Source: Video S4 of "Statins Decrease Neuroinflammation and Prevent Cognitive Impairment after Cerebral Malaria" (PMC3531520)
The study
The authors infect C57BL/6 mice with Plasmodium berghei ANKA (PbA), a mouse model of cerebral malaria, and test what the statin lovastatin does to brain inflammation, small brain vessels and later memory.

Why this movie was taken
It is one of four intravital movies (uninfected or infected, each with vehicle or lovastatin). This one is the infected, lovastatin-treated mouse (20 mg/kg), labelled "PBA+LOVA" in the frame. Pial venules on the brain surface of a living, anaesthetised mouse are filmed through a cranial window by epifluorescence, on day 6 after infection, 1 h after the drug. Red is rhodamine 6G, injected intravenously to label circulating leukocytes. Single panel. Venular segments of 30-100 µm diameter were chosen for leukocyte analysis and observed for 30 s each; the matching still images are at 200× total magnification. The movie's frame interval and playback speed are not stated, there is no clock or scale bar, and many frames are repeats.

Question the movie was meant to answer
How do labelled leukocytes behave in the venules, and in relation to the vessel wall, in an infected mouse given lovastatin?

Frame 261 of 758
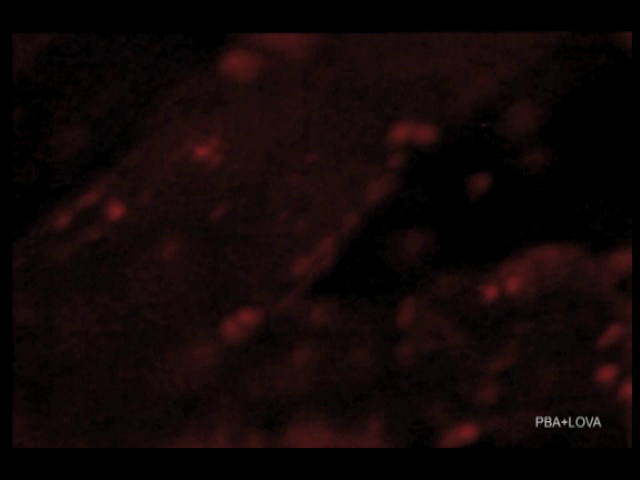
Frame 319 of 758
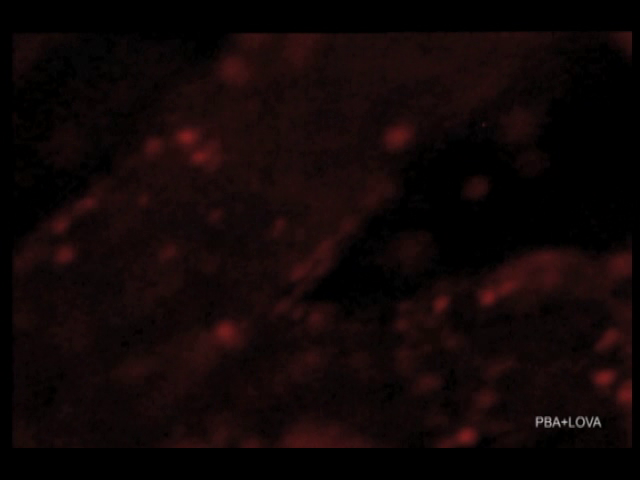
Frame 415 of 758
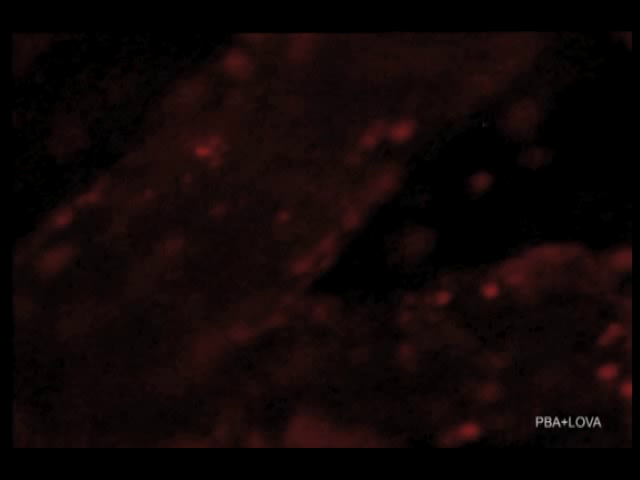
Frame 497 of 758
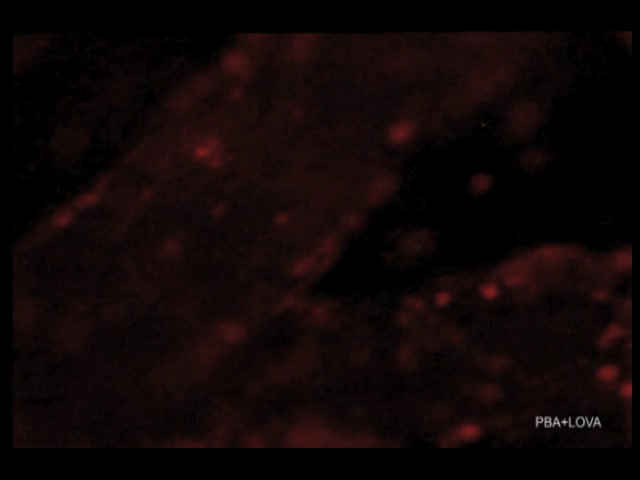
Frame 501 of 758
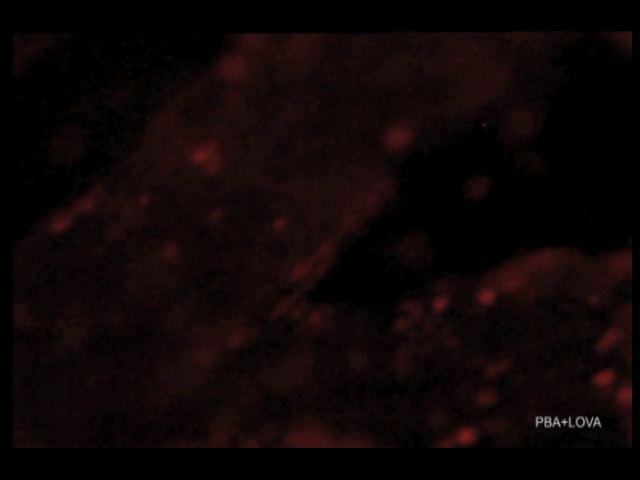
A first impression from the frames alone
A rolling leukocyte passes a held cell, decelerates and arrests. A partner lies upstream of the held cell at frame 260 and a compact cell lies on its junction side at 281. If these are the same cell, it rolled past. Measured against the held neighbour, which cancels tissue motion, the compact cell's distance grows clearly from 281 to 303, less from 303 to 319, then stays almost constant through about 665 and is still recognisable at 713. Other leukocytes pass meanwhile. Shrinking steps followed by a fixed spacing are what rolling-to-firm-adhesion conversion should look like, and it happens one hour after a drug that might be expected to oppose integrin arrest. My summary overstated its persistence: the cell is only a faint streak at 735 and is not distinct in the blurred frame 757, so its final fate is open.

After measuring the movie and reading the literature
A rolling white blood cell stops mid-movie
In a brain-surface vein of one malaria-infected, statin-treated mouse, one white blood cell moves along the wall past a stuck neighbour, slows and then stays put for at least half of the film, which is the ordinary way such cells stick to inflamed vessels.

What cannot be tested comes first: the movie shows no integrins, cell type, flow or clock, and the other movies give no fair drug comparison. So neither a mechanism nor a lovastatin effect can be claimed.

What is seen is one leukocyte, in one movie, that moves along a branch venule wall, slows and stops. Only 79 images are distinct. Relative to a long-held neighbour, its distance grows 25, 29, 40, 44, 47.5 px from frame 281 to 319 and then stays at 48 px in 42 of 42 images to 713. A wider search without a forced position gives the same result, and the scatter is like that of other static spots. The steps, 4, 10, 5, 3 and 1 px, slow overall but not from the first step. Spacing alone would be weak proof, since faint background lies at a similar distance in 19 of 29 earlier images; the bright tracked spot is what separates the arrest from background. In the last four images a weak spot remains in place while the held cell dims too, so continued adhesion is likelier than release, but not proven.

A cell seems to roll up to the held neighbour at 261-271 and emerge beyond it at 281. Continuity across that contact is inferred. At least three earlier streaks cross the same site without staying, and at least two later episodes reach or pass the stopped cell, so this is roughly one clear stop in six or more passages counted by eye. A faint second spot further along may be another stop or refocusing. Exchange of cells during overlaps, or a local snag, are not fully excluded.

If playback is 25 frames/s, an assumption, the stop lasts about 16-17 s. This does not meet a 30 s adhesion criterion such as that in a related study.

The source paper captions the movie as adherent and rolling cells, and its Fig. 4 shows both reduced, not abolished, by lovastatin; Fig. 5 shows lower ICAM-1 and CD11b. One stop is compatible with that. Roll-to-arrest has been filmed and quantified in vivo, and rolling and adherent leukocytes are established in malaria-infected brain venules. Only the setting is new. No clear repeat was found in three other movies, but these are weak negatives. The finding is a real but ordinary example, of low interest.

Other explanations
1. Refocused in place: about 2%. Against: 22 px travel relative to a neighbour that stays visible.
2. Succession of cells at one site: about 8%. For: rollers overlap it at 357-395 and 683-693, and spacing rises to 50-51.7 px at 377-395 before returning to 47.5. Against: a peak in 42 of 42 images; the passing cell is resolved beside it at 385 and 683-693. Not excluded at the overlap images.
3. The cell at 281 is not the partner at 261: about 15%. This removes 'rolled past the held cell' but not the slowing and stop.
4. Mechanical snag or low-flow pocket near the junction instead of active adhesion: about 10%. For: the faint spot nearby. Against: at least 3 earlier streaks cross the site. Flow was not measured; the movie cannot separate this fully.
5. Capture caused by the held neighbour: not testable with one event; the other passages also met the held cell and did not stop.
The percentages for 3 and 5 overlap with the main explanation and do not sum with it.

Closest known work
Nearest opened: PMC11271479 (passages): T cells rolling then arresting in mouse skin venules in vivo, velocity about 55 to 0 µm/s within 10 s with integrin activation. Same: one cell slowing to arrest. Differs: skin, known cell type, integrin readout. Left as new here: only the setting, one example in a pial venule of a lovastatin-treated PbA mouse.
PMC4102563 (passages): rolling and adherent (30 s or more) monocytes in brain venules of PbA mice, with slower rolling as disease worsens. Same bed and infection; no statin, and no single stops in the passages read.
PMC4256476 (passages): rolling, crawling and firmly attached leukocytes in PbA brain venules; other mouse strain, no statin.
PMC3118350 (passages): adherent pial leukocyte counts reduced by a nitric oxide donor.
PMC6699825 (passages): rolling velocity and arrest in cremaster venules.
PMC2217554: search listing only.

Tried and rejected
Drift (neighbour-relative spacing; shifts at most 2 px per axis except at blurred frames 145, 155, 721), refocus in place, and repeated frames: rejected. Search-window bias: checked with a wide box, result unchanged. Spacing alone as proof: rejected, because 19 of 29 early images also give 44-52 px. Automatic 'appears and stays' detector: the three highest hits are the text label; this event at (444,303), score 24.7, is the strongest other hit, with a weak one at (421,302), 7.0. S3 hits near (391,294-316), (376-380,326-337) and (306,211) looked like crowded, shifting clusters; S1/S2 hits were not used because the registration was poor and many lie on labels or edges. Correction to my first report: I called this event the third-strongest hit, which was wrong. Conversion rate by drug: not attempted, one unmatched movie per group.

